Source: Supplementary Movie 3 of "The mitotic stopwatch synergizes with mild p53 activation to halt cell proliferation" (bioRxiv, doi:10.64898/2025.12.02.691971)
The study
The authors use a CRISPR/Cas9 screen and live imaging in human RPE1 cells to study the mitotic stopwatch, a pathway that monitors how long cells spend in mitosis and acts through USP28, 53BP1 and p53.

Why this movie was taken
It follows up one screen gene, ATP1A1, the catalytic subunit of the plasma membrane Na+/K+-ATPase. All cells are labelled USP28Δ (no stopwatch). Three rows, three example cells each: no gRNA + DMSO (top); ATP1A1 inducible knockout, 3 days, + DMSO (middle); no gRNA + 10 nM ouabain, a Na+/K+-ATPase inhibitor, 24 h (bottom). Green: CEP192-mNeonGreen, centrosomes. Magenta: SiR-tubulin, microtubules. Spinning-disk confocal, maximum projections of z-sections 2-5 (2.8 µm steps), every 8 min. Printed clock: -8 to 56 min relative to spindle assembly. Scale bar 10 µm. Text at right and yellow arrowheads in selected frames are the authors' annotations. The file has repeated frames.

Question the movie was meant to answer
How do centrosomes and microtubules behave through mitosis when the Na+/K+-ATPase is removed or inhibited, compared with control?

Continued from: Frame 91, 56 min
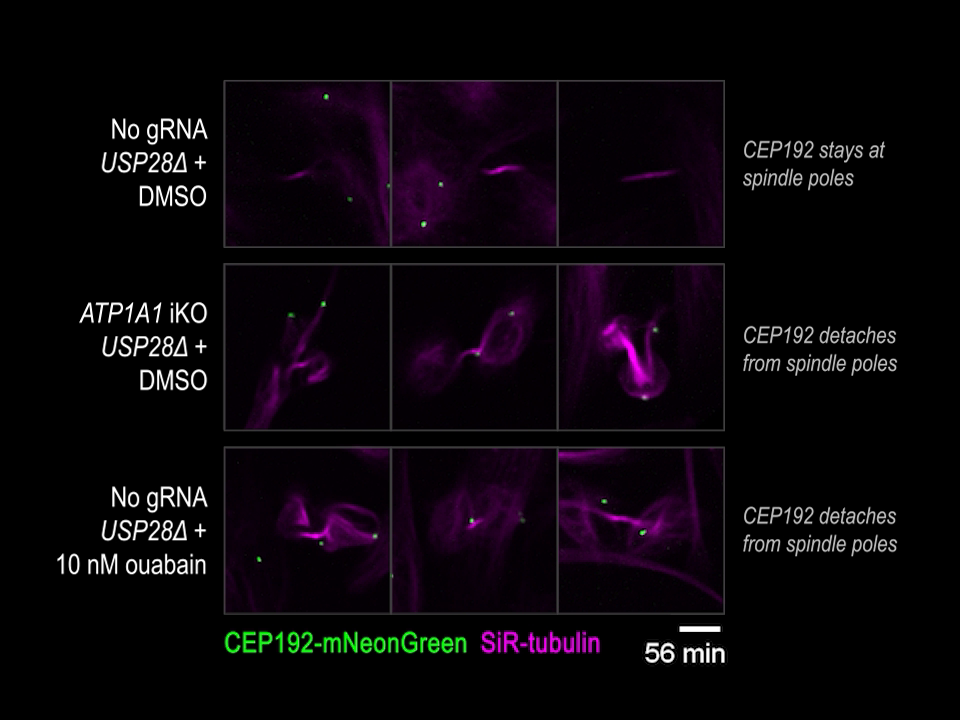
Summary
In mitosis, dividing RPE1 cells normally keep a CEP192-marked centrosome tethered to each spindle pole; in other work, dynein, NuMA and the CEP215–HSET complex maintain this link (PMC4802056). At -8 min, control centrosomes lie about 2 µm apart, while those of four of the six pump-deficient cells are 6-17 µm apart. By 0 min all nine cells have mitotic arrays. Control spindles are symmetrical by 8 min and pass anaphase onset by 16-24 min with centrosomes at both ends.

Without pump activity, centrosomes slip onto the spindle's shoulder from 8 min, and several lie outside the spindle body by 16-24 min, joined to it by fainter microtubules. The spindles stay bipolar, probably through chromosome- and augmin-dependent nucleation and motor sorting. Four of six pump-deficient cells pass anaphase onset by 24-32 min; two knockout cells hold metaphase-like spindles through 40 min and appear to leave metaphase only at 48-56 min. Displaced centrosomes keep microtubule fans or stalks. By 56 min, controls have thin bridges, while the right knockout cell still has a thick central bundle.

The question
The movie clearly answers how centrosomes and spindles behave in these examples. Controls keep CEP192 at spindle poles through anaphase (16 and 24 min). ATP1A1 knockout or ouabain weakens the centrosome–pole link without preventing bipolar spindles. At 24 min the middle knockout has its two foci off opposite flanks while both ends taper, and the middle ouabain cell elongates with both off one flank. Some centrosomes stay at poles, and overlapping foci are ambiguous in projection. The companion Movie 4 labels transient shifts in two control cells too, so lasting separation is the more specific defect. Agreement between treatments favours lost pumping as the cause, although ouabain can also signal through the pump in RPE cells (PMC5560699). The mechanism is not answered: ions, volume and tether proteins were not measured, and three selected cells per condition cannot give frequencies.

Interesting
First, both centrosomes may enter one daughter. At 48-56 min the middle knockout has both with one daughter, while the other shows microtubules without a visible focus; the left ouabain cell looks similar. Confidence is moderate, because cell edges are unlabelled. Test with a membrane marker, centrin and long tracking through the next division.

Second, anaphase is late, most strikingly in two knockout cells, and the cause may not be detachment alone. In Movie 4, two ouabain cells labelled as keeping CEP192 at the poles elongate only at 30 and 36 min, against 18 min in the two matching controls, while one cell with detached centrosomes elongates at 24 min. Two controls with transient shifts also wait until 30 min. Poor chromosome alignment could prolong checkpoint signalling, as MPS1-dependent delay does in RPE1 cells without centrosomes (PMC11296703), or altered ions might act directly. Confidence in the two knockout delays is high, and moderate that delay is general. Test by timing many cells with labelled chromosomes, with and without MPS1 inhibition.

Third, most pump-deficient daughters remain compact at 56 min, their arrays curled around probable nuclei, while control daughters have spread. Later exit is not the whole explanation: the middle ouabain cell and the right control both entered anaphase by 24 min, yet at 48 min their centrosomes are about 12 and over 30 µm apart, although displaced centrosomes make that distance an imperfect measure. In Movie 4, control daughters from cells in anaphase at 30 min look flatter at 42 min than those of an ouabain cell in anaphase at the same time. Volume control or adhesion may be impaired. Confidence is moderate. Test by measuring volume and spreading from anaphase onset, with ouabain washout.

